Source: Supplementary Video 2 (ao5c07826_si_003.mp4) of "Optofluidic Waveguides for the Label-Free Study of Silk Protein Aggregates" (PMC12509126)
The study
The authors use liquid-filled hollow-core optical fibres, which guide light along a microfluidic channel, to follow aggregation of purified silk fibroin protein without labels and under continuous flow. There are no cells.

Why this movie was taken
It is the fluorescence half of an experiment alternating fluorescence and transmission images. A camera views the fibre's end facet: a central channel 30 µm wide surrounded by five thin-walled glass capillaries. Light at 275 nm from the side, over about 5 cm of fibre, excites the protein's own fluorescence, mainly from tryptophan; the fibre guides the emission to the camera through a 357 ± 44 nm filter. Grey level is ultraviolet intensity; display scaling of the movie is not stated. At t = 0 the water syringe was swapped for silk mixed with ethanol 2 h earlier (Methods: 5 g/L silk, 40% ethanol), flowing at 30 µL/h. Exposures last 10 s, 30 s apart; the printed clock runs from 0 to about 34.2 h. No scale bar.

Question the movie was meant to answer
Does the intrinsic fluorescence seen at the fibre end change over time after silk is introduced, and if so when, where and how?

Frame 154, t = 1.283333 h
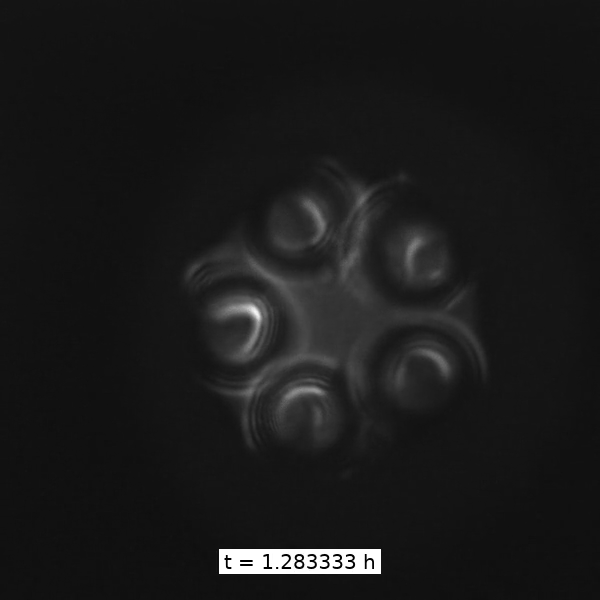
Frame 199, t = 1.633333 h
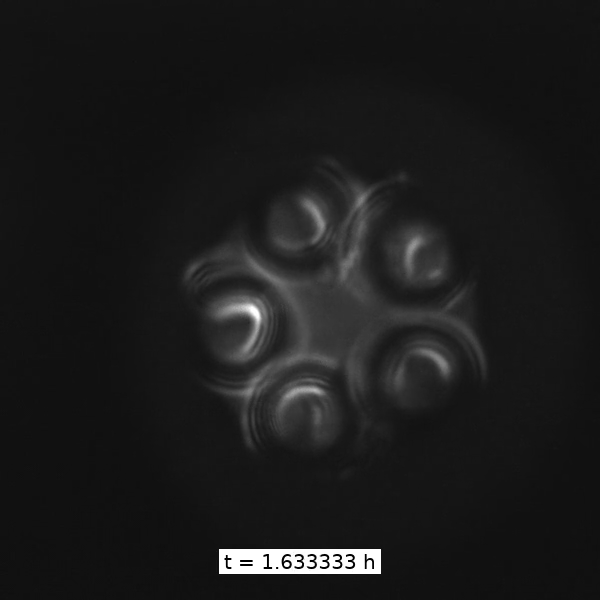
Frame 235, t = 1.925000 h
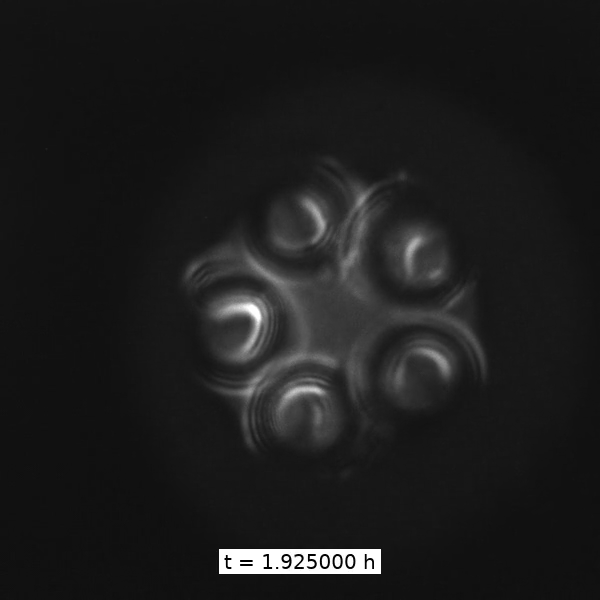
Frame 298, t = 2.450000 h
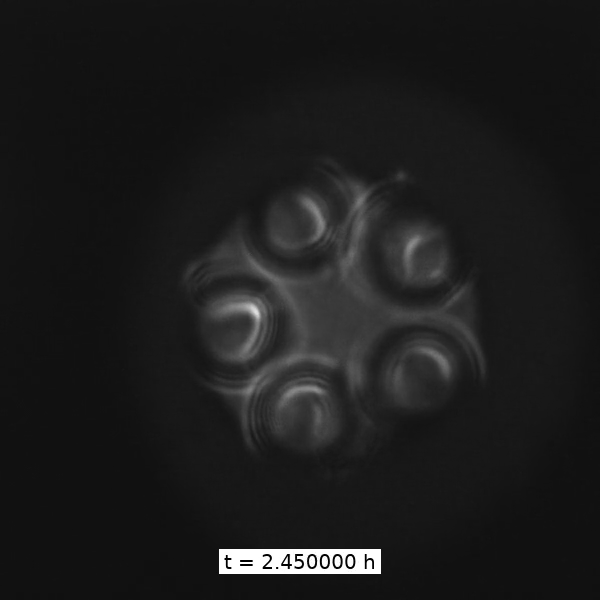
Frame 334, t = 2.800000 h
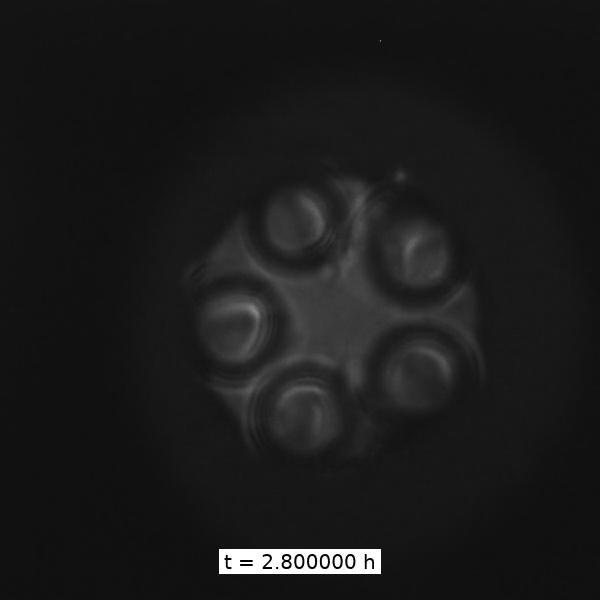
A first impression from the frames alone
Channel fluorescence hardly changes while its transmission collapses. Notes: channel transmission falls to about a fifth by 1.63 h, then from about 13% to 2% during 1.9 to 2.45 h, yet channel fluorescence holds or rises slightly. Established optics: for emission generated evenly along an absorbing or scattering guide, a fall from 13% to 2% over the same length should cut collected guided emission by roughly 40%. Inference: the loss may sit outside the excited length (upstream or at the launch end), or the visible channel glow may come mainly from protein close to the camera, or emission may have increased to compensate. Each would change what either movie says about aggregation.

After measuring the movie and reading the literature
Channel glow holds while its transmitted light collapses
In one silk run, light sent along a liquid-filled fibre's central channel fell more than eightfold between about 2.0 and 2.5 hours while the protein's own glow there stayed level and all five surrounding capillaries dimmed; the fibre's layout plus silk still flowing in can account for most of this, but the cause is untested.

When silk in ethanol replaces water in this fibre, protein fluorescence should appear and turbidity should dim light sent along the channel. The first reader noticed that during the steepest dimming the channel's fluorescence did not follow.

In the single run available this is confirmed. Scaling is fixed and linear. Core transmission went from 19% of its water value at 1.63 h to 9% at 1.98 h and about 1%, near the display floor, at 2.51 h. Core fluorescence went from 36 to 39 grey over that span and reached 41 at 2.8 h. The core is unclipped, although up to 99 pixels in bright arcs are clipped, so losses outside the core are underestimates.

The rest of the facet behaves differently. From 2.16 to 2.80 h, 5 of 5 capillaries lost 31-51%, 4 of 4 outer liquid regions lost 15-50%, and the whole facet lost 37%; the core gained 10%. The paper's Fig. 5c plots the sum, which falls alongside transmission, so the mismatch is hidden there.

Does a level core say anything about protein? No test here can decide, because attenuation along the fibre and silk concentration were not measured. A constant source is clearly rejected: it predicts a fall of 18-46% from 2.04 to 2.33 h depending on offset, against 3% observed. But the source was probably not constant, since silk was still entering. When emission and attenuation rise together a guided signal levels off, as in known inner filter effects. With 5 of 17 cm excited, starting 3.5 cm from the camera, this predicts 6 of 6 points from 2.1 to 2.45 h within 10%. The setup photo suggests 3-4 cm by eye.

That support is fragile. The 3.5 cm was fitted; leaving it free and using data only to 1.5 h over-predicts about twofold; fixing it at 5.5 cm under-predicts by up to about 30%; after 2.45 h the model runs 10% low. Cladding glow barely rose during the steepest step, so concentration alone is doubtful. In that step, 2.10-2.22 h, transmission fell 2.9-fold with all main fluorescence regions within 3%, which fits loss beyond the excited stretch or at the launch gap. Capillaries then dim, so loss or mode change also reaches the fluorescence path.

Two rivals remain open: near-end or diffuse light dominating the core, suggested by its nearly even 5 h picture, and brightening of the protein, which is less excluded than I first wrote because the dimmest parts of the capillaries fell only 6-21%.

What is new is narrow: a regional split in one run, absent from the text. It cautions that the summed fluorescence fall after 2 h should not be read as protein change alone.

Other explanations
1. Core glow is mainly near-end or diffuse cladding light, not long-range guided emission (about 27%). FOR: at 5 h fluorescence is nearly even between core (42) and outer liquid (24-32), while residual transmission is confined to the core (1.4 against 0-0.5). AGAINST: the lamp is drawn well above the facet; light born outside the core could also look even. No spatial test possible.

2. Emission per protein rose enough to offset attenuation (about 10%). FOR: the paper says tryptophan emission is expected to rise; the dimmest third of each capillary, outside the arcs, fell only 6-21%, so the 31-51% capillary falls do not exclude it. AGAINST: the paper's cuvette emission at 357 nm falls; the cancellation would have to be close.

3. Launch or lamp drift only (about 5%). FOR: would spare fluorescence, as in 2.10-2.22 h. AGAINST: capillary fluorescence, from a different lamp, changes within about 0.1 h; the 365 nm lamp is steady over two hours in Fig. S4.

4. Display, clipping or drift artefact (about 3%). Clipping exists in fluorescence arcs but works against the capillary fall; the core is unclipped.

First reader's constant-source prediction: with 5 of 17 cm excited, expected change from 2.04 to 2.33 h is -18% (offset 0), -32% (2 cm), -40% (3.5 cm), -46% (4.5 cm); observed -3%. The mismatch is real against a constant source, so the reader's reasoning holds in direction.

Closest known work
Nearest: PMC12509126 (opened, source): same run, summed traces; and PMC10483458 (opened, passages): inner filter effect makes fluorescence nonlinear in concentration, with plateaus in extreme cases. Same principle; differs in being absorption in microplates, not scattering in a fibre.

PMC12873384 (opened, passages): silk fibroin gelation with neutron scattering, turbidity and thioflavin-T fluorescence; turbidity rises while fluorescence stays flat early. Different probe, acid trigger, no waveguide.

PMC10334427 (opened, passages): absorption monitoring in hollow-core fibre microreactors; the passages show no comparison of fluorescence with attenuation.

PMC10091410 (abstract opening only): silk fibroin kinetics, no waveguide.

The authors' 2022 fibre paper on protein fluorescence (cited) was not found and not checked.

LEFT AS NEW: only the region-resolved split (core level, 5 of 5 capillaries dimming) in one run.

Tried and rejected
- Claim that the facet loss comes mainly from bright arcs: withdrawn. The brightest-loss 10% of pixels carry 41% of the loss, capillary discs 29%, though clipping lowers both.
- Claim that saturation was one isolated pixel: wrong, corrected.
- Claim that capillary dimming excludes molecular brightening: weakened, see rival 2.
- Simple saturating model (S = 36.9, g = 0.86) overshoots after 2.1 h (34-36 against 30-31); freeing both lengths is degenerate.
- Lost-fluorescence map against transmission map: correlation only 0.38, so the lost arcs are not simply the transmitted pattern.
- Onset at 0.7-0.8 h does not resolve direction at the sampled interval (every seventh frame).
- Transmission after 2.5 h not used as quantitative depth.

